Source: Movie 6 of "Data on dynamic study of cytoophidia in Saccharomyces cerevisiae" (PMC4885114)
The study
Cytoophidia are filamentous structures formed by metabolic enzymes. The authors film living budding yeast in which one of six filament-forming proteins is fused to GFP, then track the cytoophidia to analyse their motility.

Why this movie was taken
It is one of six raw movies, one per protein. Here the cells express Pfk2p (phosphofructokinase) fused to GFP, from the yeast GFP clone collection. Signal is shown in greyscale, and brighter means more Pfk2p-GFP; the paper calls the foci and filaments formed by the tagged protein cytoophidia. Cells were grown at 32 °C for 24 h to stationary stage, diluted in PBS, settled as a single layer on a glass-bottom dish and imaged live at room temperature on a laser-scanning confocal microscope (63X objective). Single panel, cropped and compressed for publication. Recorded at 1.29 s per frame for about 10 min; the printed clock runs from 0.00 to 602.43 s. Scale bar 10 µm. The frames carry no protein label; the identity comes from the caption.

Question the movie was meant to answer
Do the Pfk2p-GFP structures move within living cells over about 10 min, and if so, how?

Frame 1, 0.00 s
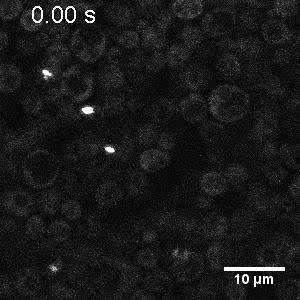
Phosphofructokinase commits sugar to glycolysis by phosphorylating fructose-6-phosphate. Pfk2p is its β subunit, known from other work to join Pfk1p in a soluble, cytosolic hetero-octamer. These yeast have been grown to stationary stage and moved into PBS, which supplies no sugar, so demand for glycolysis is probably low. In such starved cells many metabolic enzymes condense into foci or filaments, which may store or regulate them. The experiment asks whether Pfk2p assemblies are held in place, jiggle by diffusion in the cytoplasm, or are carried along directed paths.

At this moment most cells in focus keep Pfk2p-GFP dispersed: a faint haze fills the cytoplasm, though some of it may be autofluorescence. In several larger cells the haze forms a rim around a dark interior, probably a big vacuole that excludes the enzyme and confines it to a thin cytoplasmic shell. A few cells have concentrated Pfk2p into compact assemblies. Three are very bright and slightly elongated, roughly 1.5–2 µm long, and a few others are dimmer, perhaps smaller or partly out of focus. Short rods and clusters are hard to tell apart at this resolution, and a single optical section misses assemblies above or below it. Motion cannot yet be judged.

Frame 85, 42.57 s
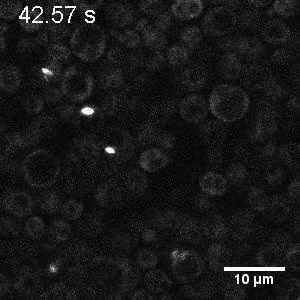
Over these 43 s the Pfk2p assemblies stay intact and nearly in place, so they behave as stable bodies with little freedom to move. The two brightest keep their size and orientation and shift only about 0.1–0.2 µm, too little to separate from slight cell or stage movement.

The assembly in the upper-left cell is looser. It wobbles, tilting more steeply midway, then shifts about 0.3 µm over the last 20 s and ends as a slimmer, flatter rod with a dim patch beside it. Neighbouring cells do not make the same shift, so the motion probably belongs to the assembly or its own cell. It fits constrained thermal jiggling, although one short drift cannot exclude active transport.

In other work, the cytoplasm of starved yeast becomes acidic and stiff, which slows large particles. That, crowding beside the vacuole, or tethering could hold these assemblies. The dispersed Pfk2p pool shows no clear exchange with them, and small focus changes could explain the altered dim clusters.

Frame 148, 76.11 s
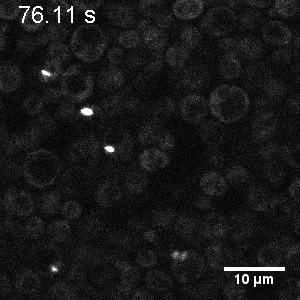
The Pfk2p assemblies keep jiggling in place rather than travelling, and they do so independently. The upper-left rod moves about 0.25–0.3 µm within roughly 8 s, undoing most of its earlier outward shift, then wavers around that spot. The lower of the two brightest drifts only about 0.1 µm, the opposite way, and the largest a similar amount. Averaged over tens of seconds, the surrounding cells stay put to within about 0.1 µm, so neither field drift nor rocking of whole cells explains the upper-left rod's return. A reversal like this favours confined thermal motion over motor-driven transport.

The largest assembly moves little, as expected if bigger bodies are more tightly hemmed in by cytoplasm, though tethering would look the same.

The dim lower-left focus wavers by up to about 0.25 µm but ends only 0.1 µm away, and it brightens by about 15%. The lower cell's paired foci also brighten, and their spacing narrows slightly, from about 1.5 to 1.3 µm, without fusing. Rotation or a slow change of focus could do this, so it does not show that Pfk2p is assembling.

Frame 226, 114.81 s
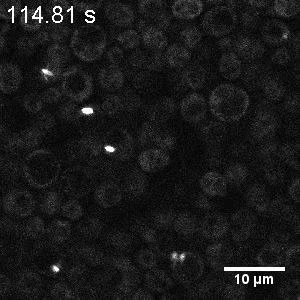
Confinement still dominates: after another 39 s, no Pfk2p assembly has travelled across a cell. The lower of the two brightest rocks slightly in tilt but ends almost where it began, and the largest shifts only about 0.1 µm. This back-and-forth fits thermal jiggling in a stiff cytoplasm or on a loose tether, with no sign of sustained transport.

The upper-left assembly again shows a dim arm splaying from the rod, which fades and returns. It could be a second strand or neighbouring cluster pivoting through the focal plane. The lower-left focus moves about 0.2 µm and brightens by roughly 30%, while the largest assembly loses a few per cent. The paired foci, still about 1.3 µm apart at the edge of a vacuolated cell, also brighten. Opposite trends in different cells suggest a slow shift of focus more than a common gain of Pfk2p.

A small body appears in the rim of a vacuolated cell at upper right, first as a faint streak from about 95 s, then as a distinct spot by 115 s. Nothing stood above the haze there before. It may have moved into the section, or Pfk2p may have condensed locally; a single section cannot separate the two.

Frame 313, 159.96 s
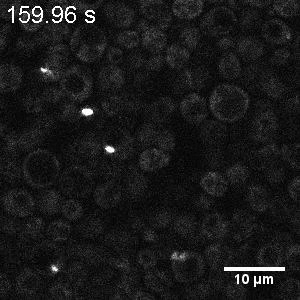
The Pfk2p assemblies remain intact and caged, except the smallest, which makes its first clear excursion. In the vacuolated upper-right cell the small body dims, then moves roughly 1 µm along the cytoplasmic rim between about 125 and 148 s, becoming sharp as it goes. By about 160 s it lies back near its start, faint again. Out and back within 35 s suggests diffusion along the shell beside the vacuole, with the dimming due to movement out of focus. Handover between two bodies remains possible.

The upper-left assembly is clearly flexible or composite rather than a single stiff rod. Its brightest end lies about 0.4 µm farther out by the end, while the part behind it dims into a diffuse tail. Much of that apparent shift is therefore probably pivoting or rearrangement, with parts tipping out of the thin optical section.

The two brightest assemblies hold their shape and waver by only 0.1–0.15 µm. The lower-left focus ends about 0.2 µm away, back toward where it was, which weakens the case for directed creep. The paired foci stay about 1.3 µm apart and lose sharpness late; defocus explains this better than loss of Pfk2p, because their total signal hardly falls.

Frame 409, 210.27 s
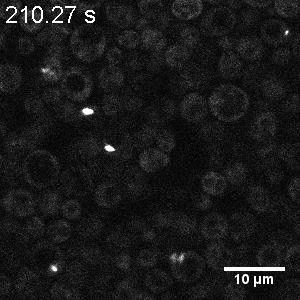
The Pfk2p assemblies stay caged, but the smallest visible one shows the most freedom. In the vacuolated upper-right cell, the spot stays faint until about 177 s, sharpens by 186 s and remains visible to the end. It finishes roughly 0.8 µm along the same rim, retracing its earlier excursion. This supports one small Pfk2p body wandering in and out of focus within the shell beside the vacuole, although local condensation or a second body remains possible.

The two brightest assemblies and the lower-left focus waver by about 0.1–0.2 µm, so the lower-left focus has not continued its earlier creep. The paired foci separate clearly again, about 1.2 µm apart, and are somewhat brighter than before, which makes bleaching or Pfk2p loss an unlikely cause of their earlier dimming.

The upper-left assembly dims and fluctuates while its outer end stays nearly in place. The dispersed signal in the surrounding cells is steady, so bleaching does not explain the dimming. The brightest assemblies are overexposed and cannot serve as that control. Pivoting out of focus is the likelier cause, but partial disassembly cannot be excluded.

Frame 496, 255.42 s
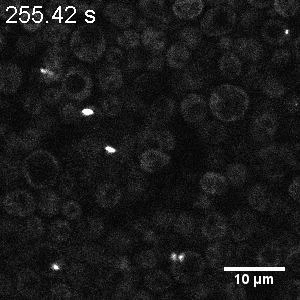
The smallest Pfk2p body now gives the clearest evidence for confined wandering. In the vacuolated upper-right cell it shifts about 0.7 µm along the rim within 7 s, lingers there until roughly 232 s, is back near its start by 240 s, and then wavers. It stays visible throughout, so one body exploring the cytoplasm beside the vacuole explains it better than repeated condensation. The out-and-back path suggests diffusion rather than one-way transport.

The larger assemblies stay caged. The largest barely moves, the lower bright one drifts by less than 0.2 µm from about 236 s, and the lower-left focus moves about 0.3 µm in a different direction, starting near 239 s. Common drift therefore cannot explain both.

The upper-left assembly again shows a slim rod behind its outer end, which weakens the case for disassembly and supports pivoting through focus. The paired foci blur and shift by about 0.3 µm near 232 s, then return and resolve cleanly about 1.2 µm apart, so they remain separate. A faint speck in the section from about 245 s, at the far right, is too dim to call assembly.

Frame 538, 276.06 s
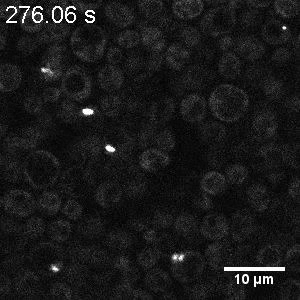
The smallest Pfk2p body remains the most mobile, again moving along its confined cytoplasmic rim. In the vacuolated upper-right cell it advances about 0.8 µm in stages, with one clear shift at roughly 266–270 s, then lingers near its new position. Pauses between shifts suit diffusion through crowded cytoplasm or brief trapping. Transport along actin is not excluded, but the earlier return toward its start makes a steady directed run less likely.

The paired foci are not rigidly spaced: the outer one wavers inward about 0.2–0.3 µm, closing the gap from roughly 1.3 to 1.0 µm. Two peaks remain, so there is no fusion. Independent jiggling or tilting of a linked pair could both shorten the gap in this section.

The lower-left focus creeps about 0.25 µm, while the largest assembly barely moves and the lower bright one wavers slightly. The upper-left rod persists, with its diffuse patch still visible. The far-right speck disappears from the section, so its nature stays unresolved.

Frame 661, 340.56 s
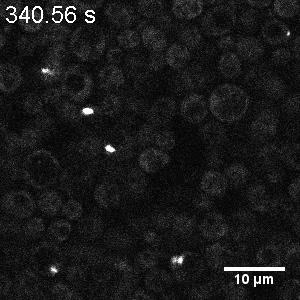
The paired Pfk2p foci make their first clear hop. At about 276–281 s both jump roughly 0.5–0.6 µm together, toward the interior of the vacuolated cell they sit on, then stay there. That cell does not move by more than about 0.1 µm, so rocking of the host is not the cause. Moving together suggests a physical link or shared surroundings, such as a shifting vacuole edge. They stay about 1.0–1.2 µm apart without fusing, and both end brighter than before the jump, probably because they now lie better in the section.

In the vacuolated upper-right cell, the smallest body wavers by 0.3–0.5 µm, dims briefly near 322 s, then from about 328 s moves roughly 0.7 µm back along the rim, reversing its previous advance. Reversal again fits diffusion within the cytoplasmic shell better than a directed run.

The lower-left focus moves back and forth by up to about 0.4 µm, ending about 0.2 µm away, while the two brightest stay within 0.1–0.2 µm. The upper-left assembly keeps its bright outer end roughly in place as its dim arm fluctuates, again suggesting pivoting.

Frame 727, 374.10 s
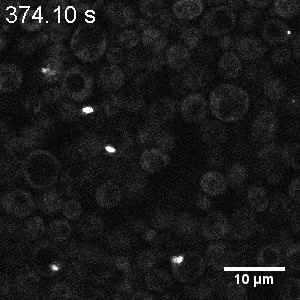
The Pfk2p assemblies stay caged over these 34 s, and the most mobile one pauses. In the vacuolated upper-right cell, the smallest body reaches its new site on the rim within a couple of seconds, then holds within about 0.2 µm of it and looks sharp. A pause this long can occur in ordinary slow diffusion, and brief trapping in the cytoplasmic shell would look the same.

The main change is in the paired foci: they draw closer, from about 1.0 to 0.75 µm, and end as one bright lobe with a dimmer shoulder, tilted by 10–15°. They grow brighter as they close up. Tilting out of the section should shorten the gap by dimming one of them, so real approach is becoming plausible, though overlap along the viewing direction remains possible and two lobes can still be distinguished. In hypoxic yeast, Pfk2p-GFP bodies fuse slowly, over minutes to an hour, as a gel would [PMC7162659].

The lower-left focus ends about 0.3 µm away in smooth drift, while the two brightest assemblies shift only about 0.1 µm. The upper-left assembly keeps its outer end nearly anchored while it dims and its arm splays, consistent with continued pivoting. A faint speck at the far right appears at the end, too dim to interpret.

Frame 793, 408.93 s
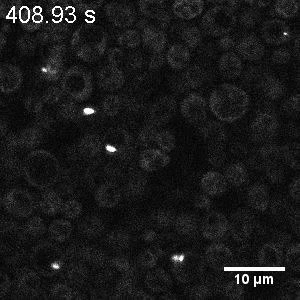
Confinement still governs the larger Pfk2p assemblies, while the smallest body resumes wandering after its pause. In the vacuolated upper-right cell it moves roughly 1 µm, mostly between about 386 and 397 s, then backtracks around 0.5 µm by the end. This renewed reversal favours a diffusive search, though a brief active pull is not excluded. The excursion runs inward from the cell's outer edge toward the vacuole, rather than along the rim. The cytoplasmic shell here is roughly 0.9 µm thick, so the body can cross it and still remain in cytoplasm; it need not pass over the vacuole.

The paired foci shift together about 0.3 µm between 395 and 405 s, undoing part of their earlier inward hop, and level out into two peaks about 0.9 µm apart. Their host cell stays put. They are therefore not yet fused, and moving as a unit supports a link, although they remain closer than before.

The largest assembly and the lower-left focus shift only about 0.1–0.25 µm, and the lower bright one less. The upper-left assembly keeps its outer end in place as its arm fluctuates, while the far-right speck leaves the section.

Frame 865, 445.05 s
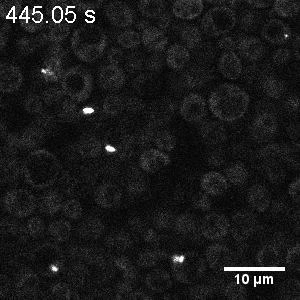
The Pfk2p assemblies remain caged, and the lower-left focus makes a modest excursion. It stays within about 0.2 µm until about 427 s, then moves roughly 0.4 µm over the last 18 s, back toward where it had been earlier. The two brightest assemblies shift only about 0.1 µm, and its own host cell stays in place to within about 0.1 µm, so neither field drift nor rocking explains this. Slow diffusion beside the large vacuole that fills its cell, or escape from a local cytoplasmic cage, is probable; a short active pull could look the same.

The smallest body makes no long excursion. It moves about 0.45 µm outward, then back inward by a similar amount, dims near 440 s and is still faint at the end, probably because it has moved partly out of focus.

The paired foci draw slightly closer, to about 0.85–0.9 µm, but two lobes remain. The upper-left assembly keeps its outer end within about 0.3 µm while its arm reappears, supporting continued pivoting rather than disassembly.

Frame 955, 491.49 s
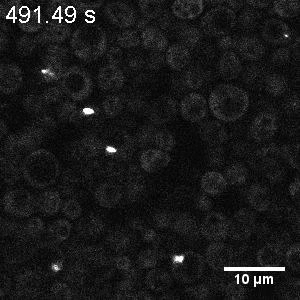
The Pfk2p assemblies remain caged, and the smallest body repeats its out-and-back wandering. In the vacuolated upper-right cell it shifts about 0.4 µm outward by 454 s, dips about 0.5 µm inward toward the vacuole near 464–467 s, and returns to the outer edge by about 476 s. Between 480 and 485 s it moves roughly 0.7 µm along the rim, and it ends close to where it began. With almost no net travel, diffusion in all directions allowed by the cytoplasmic shell explains it better than a sustained motor-driven run.

The lower-left focus wavers, then moves about 0.3 µm after roughly 470 s, and ends lower in peak brightness and slightly broader. Its total signal is unchanged, so tilt or slight defocus is likelier than loosening or loss of Pfk2p. The two brightest assemblies shift only about 0.1 µm, so whole-field drift does not explain it.

The paired foci move little and stay close, ending about 0.7 µm apart as a bright lobe with a shoulder. The upper-left assembly keeps its outer end in place while its arm fluctuates.

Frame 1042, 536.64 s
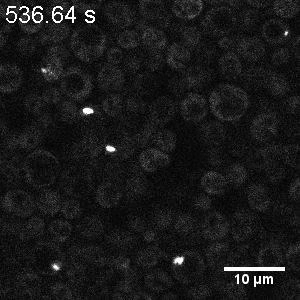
The upper-left Pfk2p assembly changes most: from about 515 s its rod dims, and by 537 s only a weak outer end and a few specks remain. The outer end stays within about 0.3 µm, at the edge of that cell, so it is probably held there. The haze in its host cell is no brighter than in earlier minutes, so release of Pfk2p into the cytoplasm has no support here, although a small amount could escape notice. Tilting or leaving the section fits, since the arm has faded and returned before. The dispersed signal in neighbouring cells is steady, which argues against bleaching.

The lower-left focus is compact again by 499 s, makes a 0.35 µm shift near 516–520 s that returns it from a brief excursion, and ends near its starting place, so its earlier broadening was probably tilt or defocus.

The smallest body dims near 515 s, then reappears about 0.5 µm along the cell's rim, another small shift. The paired foci hop about 0.25 µm near 503–508 s and end tilted by about 13° and largely overlapping, about 0.7 µm apart. Because they move as one and are closer than ever, slow joining is now a fair alternative to simple overlap.

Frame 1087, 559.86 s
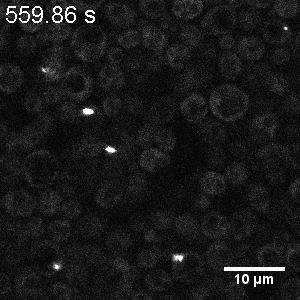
The smallest Pfk2p body makes another abrupt shift while the larger assemblies stay caged. In the vacuolated upper-right cell it barely moves until about 550 s, then by 553 s lies roughly 0.7–0.8 µm farther along the cell's rim, where it stays. A step this fast is somewhat larger than its usual diffusion would give, which suits escape from one local trap into the next. A brief active pull could look the same, but quiescent yeast are known to replace their actin cables with immobile-looking actin bodies [PMC2440520 describes these as a non-polarized actin structure], which makes cable transport less likely.

The paired foci move about 0.4 µm together, mostly after 553 s, and level out into two touching lobes less than 0.8 µm apart. Their host cell stays put, so this shared motion supports a linked pair. The two brightest assemblies shift by less than 0.1 µm, so field drift does not explain it.

The upper-left assembly keeps its outer end within about 0.2 µm. A dim arm flickers back but ends as a short streak, so tilting is supported without ruling out partial breakup.

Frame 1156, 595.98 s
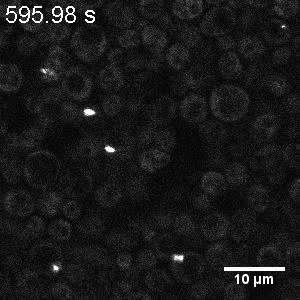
The Pfk2p assemblies approach the end of the movie still caged, and the upper-left one partly recovers its shape. Its dim arm is visible again by about 591 s and persists, blotchy, to the end, while the outer end stays within roughly 0.3 µm. This return favours pivoting through the section over the breakup considered earlier. The haze in its host cell does not rise, so the movie gives no sign of released Pfk2p.

The smallest body shifts about 0.8 µm by 578 s, inward as well as along the rim, dimming as it goes. It then sharpens and drifts about half of that back, another short excursion that probably passed partly out of focus. The paired foci tilt near 578 s and level out again, two lobes about 0.8 µm apart in almost the same place.

The largest assembly moves about 0.2 µm, the lower bright one ends where it began after wavering by less than 0.2 µm, and the lower-left focus wavers by about 0.3 µm. Over ten minutes, Pfk2p structures therefore do move: the largest by little more than jitter, the paired foci by occasional joint hops, and the smallest by wandering along its cytoplasmic shell. No sustained directed transport is visible.

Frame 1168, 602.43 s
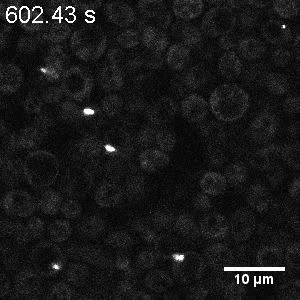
The Pfk2p assemblies end the movie intact and caged, with no new hop in these last 6.5 s. All shift by only about 0.1–0.2 µm. Several of the larger ones move the same way, so slight common drift may account for part of that. The smallest body stays at its latest site by the cell's edge, still pausing after its last excursion. The upper-left assembly keeps its outer end in place while its arm changes from blotchy to a fainter, smoother streak, and the paired foci become less equal in brightness without merging. Both changes fit small tilts through the section.

Over ten minutes, size may help set mobility: the most compact body makes sub-micrometre to roughly 1 µm excursions with reversals, while the largest mostly wavers. Stiff, crowded cytoplasm would probably produce this, but with so few assemblies, tethering or brief active pulls remain possible. Separating these would need tests such as disrupting actin or restoring glucose.

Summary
Pfk2p, a subunit of glycolytic phosphofructokinase, stays mostly dispersed in these stationary-stage yeast, and a few cells concentrate it into compact assemblies. PBS supplies no sugar, so glycolytic demand is probably low, and the assemblies may store or regulate idle enzyme. The bodies already present at 0 s persist to 602 s, mostly in the cytoplasm beside a large vacuole. The two brightest keep their shape and waver by about 0.1–0.3 µm. The lower-left focus rocks and ends roughly 0.5 µm from its start. The upper-left assembly holds its outer end after about 160 s while its arm fades and returns, nearly vanishing near 537 s and partly recovering by 591 s, probably by pivoting through the section. The paired foci draw together, from about 1.5 µm apart at the start to about 0.8 µm at the end, brightening at least twofold, and hop jointly near 277, 400, 505 and 555 s. The smallest body, first seen as a faint streak near 95 s in the rim of a vacuolated cell, makes repeated excursions of up to about 1 µm.

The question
The Pfk2p structures do move, but mobility differs between them. None of the larger bodies crosses its cell, and the largest moves little more than measurement jitter plus slow drift. The smallest reverses, as at 125–160, 210–240 and 386–409 s. Its motion across the cytoplasmic shell is bounded at roughly 0.9 µm, while its motion along the shell keeps spreading almost as free diffusion would, at about 0.004 µm²/s. The host cells stay fixed to about 0.1 µm, so neither field drift nor rocking of cells explains these movements.

The movie answers whether they move clearly, but how only partly. Reversals without net direction favour diffusion in crowded cytoplasm bounded by vacuole and cell edge over sustained transport. In other work, starvation restricts large particles through acidification [PMC4850707] or crowding after volume loss [PMC4811765], and actin filaments are largely lost [PMC4811765]. A single section and few bodies leave tethering and brief active pulls possible.

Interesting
1. Only a handful of the many cells in view show assemblies; their neighbours keep Pfk2p dispersed. Assembly may depend on each cell's age, energy or pH. I am fairly sure of the heterogeneity, though one section undercounts. Z-stacks with a pH or ATP sensor would test it.

2. The paired foci approach and brighten until about 380 s, while the upper-left assembly loses roughly half its signal, mostly by 170 s. Dispersed signal in the cells is steady, so bleaching is not the cause. A slow focus change fits the first 200 s, when the lower-left focus also brightened and the largest dimmed. The pair's later approach, after those others settle, may be slow joining: in hypoxic yeast, Pfk2p-GFP bodies fuse over minutes to an hour [PMC7162659]. I am confident of the approach in this section and unsure of joining. Z-stacks and FRAP would separate these.

3. The smallest body sometimes steps 0.7–0.8 µm within 5 s, more than simple diffusion at its usual rate predicts, and the pair hops as a unit. Both may escape local traps or loosely touch the vacuole or cell cortex. I am confident of the steps and unsure of the cause. Faster 3D tracking with vacuole and plasma-membrane markers, with and without latrunculin, would test this.

